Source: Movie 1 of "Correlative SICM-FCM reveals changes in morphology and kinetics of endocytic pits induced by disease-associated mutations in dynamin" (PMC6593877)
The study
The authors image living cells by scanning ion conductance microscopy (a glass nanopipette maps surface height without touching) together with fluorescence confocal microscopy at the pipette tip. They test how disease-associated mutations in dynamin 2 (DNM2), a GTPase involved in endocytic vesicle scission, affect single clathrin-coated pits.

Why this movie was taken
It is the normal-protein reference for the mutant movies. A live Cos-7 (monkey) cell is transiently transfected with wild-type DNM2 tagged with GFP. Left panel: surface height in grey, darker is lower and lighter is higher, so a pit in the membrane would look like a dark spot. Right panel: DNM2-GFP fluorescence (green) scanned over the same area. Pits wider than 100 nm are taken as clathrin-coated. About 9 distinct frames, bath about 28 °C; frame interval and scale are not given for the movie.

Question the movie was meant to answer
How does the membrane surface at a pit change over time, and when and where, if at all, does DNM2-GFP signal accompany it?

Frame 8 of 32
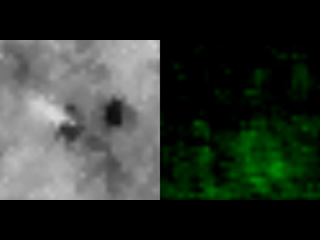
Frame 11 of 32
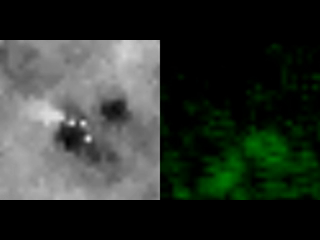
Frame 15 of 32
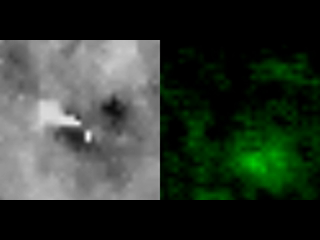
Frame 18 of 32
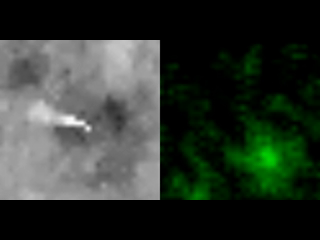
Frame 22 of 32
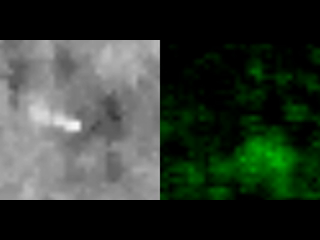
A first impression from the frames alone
The strongest DNM2-GFP concentration sits over a shallow trough, about one pit width from the central opening, not over either deep pit. Seen: DNM2-GFP gathers over the trough from frame 8, roughly doubles by 15, is sharpest at 18 and is mostly gone by 25, while both deep pits lack a spot of their own. A low furrow runs from the central pit toward this place at frames 8 to 11. Known: dynamin assembles on narrow necks and also binds actin. Inference: the cell may be drawing in a narrow or tubular third site whose opening is too fine for the pipette to follow, or the central pit may extend sideways below the surface so that its neck lies away from its mouth. Actin-linked dynamin or a misalignment between the two scans could give the same offset.

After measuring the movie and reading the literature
Dynamin glow beside pit: probably scan misalignment
In one cell the dynamin glow is drawn about 0.45 micrometres from the nearest deep pit, but clathrin, which should lie on its own pits, is displaced too in 2 of the paper's 3 clathrin movies, so a mismatch between the height and fluorescence images is more likely than a hidden membrane tubule, though this movie alone cannot prove it.

The deciding test, beads imaged in both channels, cannot be run here, and the substitute inside this movie fails: a shift of (-8,+40) px raises the pit-GFP correlation from 0.04 to 0.42, but 6 of 30 frame-shuffled controls do as well, and 27 of 30 once the time-mean is removed. The cause of the offset is therefore inferred.

What is seen: in one cell, nine distinct images, dynamin-GFP is strongest over a shallow trough in three (127, 163, 124 at frames 15, 18, 22), while the deep right pit never exceeds 25 and the central pit 36. By the paper's scale the spot lies about 450 nm from the right pit and about 370 nm from the central one, some 1.5-2 of these pits' own widths, not one. The furrow is continuous in one image and gone when GFP peaks. GFP over the trough is already raised at frame 4.

A hidden tubule gets no special support. Trough depth follows the right pit's depth (r 0.95), and GFP follows neither better (0.47 and 0.54).

The argument for misregistration comes from other movies. Clathrin should sit on its own pit, yet in 2 of 3 clathrin movies it does not: movie 6 is displaced by (-32,+32) px and movie 5 by (-24,-8), and 0 of 30 shuffled controls match either. The same test puts movie 2 (mutant dynamin) close to zero shift. In this movie, frame 11 has two pits and two patches with nearly the same displacement.

Against it: that match holds in one of nine images; movie 3's raw test fails (9 of 30); movie 4 is untestable; and pits and GFP do not clearly move together from image to image except in movie 2. The offset vectors differ between movies, so it is not one instrument constant. An unrelated dynamin structure under the membrane remains a real alternative.

An AFM-confocal study in the same cell type, with explicit alignment, found 38 +/- 13 nm between clathrin and pit; an asymmetric partner, CIP4, lies about 127 nm from clathrin. Both are well below the offset here.

The paper treats the spot as the right pit's signal, and my word search found no registration check. Fig. 2A nevertheless draws the height line through the pit and the fluorescence line through the spot, lower in the panel, so Fig. 2C pairs two places. If misalignment is the cause, the paper's timing can stand.

Verdict: observation partly confirmed, mechanism not supported, most likely an instrumental displacement (about 65%, inferred).

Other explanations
(a) Third, narrow or tubular DNM2 site under the trough, about 8%. For: overlap of trough and spot; furrow at frame 11 (1 image). Against: trough depth tracks right-pit depth (r 0.95), GFP tracks trough (0.47) no better than right pit (0.54) or central pit (0.41), n=9; furrow absent at peak GFP. Untested: no depth or EM data.
(b) Central pit extends sideways so its neck is away from its mouth, about 4%. Needs about 370 nm of sideways travel; untested.
(c) Actin-linked dynamin, about 8%. Nearest measured asymmetric partner, CIP4, is 127 +/- 67 nm from clathrin, shorter than here; no actin marker.
(d) Unrelated DNM2 structure (endosome, vesicle or another coat just beneath), about 15%. Compatible with everything in this movie; fluorescent clathrin spots without a surface pit are reported in COS-7.
(e) Noise or bleaching: unlikely for frames 15-22.

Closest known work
Nearest: PMC5953504 (opened, passages), HS-AFM with confocal in live COS-7 at 28 C. Same cell, same kind of measurement, dynamin assigned to the pit; clathrin-pit offset 38 +/- 13 nm live (n=8), 27 +/- 20 nm fixed, after stated x-y alignment. Differs: here the offset is some tenfold larger and no alignment is reported.
PMC10393992 (opened, passages): CIP4 beside clathrin at 127 +/- 67 nm (n=160). Same idea of asymmetry, other protein, shorter distance.
PMC6593877 (source, opened). PMC3544149 (opened, passages): SICM review, no offset in passages seen.
PMC3352948 (2012 SICM pit closure) and PMC2367192 (scanning surface confocal), the most likely to give registration accuracy, could not be opened. PMC12183587 seen as abstract only (three-point calibration of optical and pipette positions).
Left as new: only a technical point, that Fig. 2's height and fluorescence profiles are from displaced places; no biology.

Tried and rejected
One fixed offset for all movies: rejected, vectors differ. Registration shown within this movie: fails against shuffled frames (6 of 30 raw, 27 of 30 time-mean removed; an earlier, coarser null in a check looked slightly more favourable). Per-frame best shifts in movies 3, 5, 6: picked per image without a null, and only 7 of 63 images of movie 6 passed the cut-off, so replaced by the pooled test in a check. Movie 3's wandering shift as drift: not separable from moving protein. Peak-to-peak tracking: weak co-tracking in movies 3 and 6 (-0.18/-0.06 and -0.04/0.21). Movie 4: best shift at search edge. Two-pit match: 1 of 9 images only. Green saturation or black clipping: none.

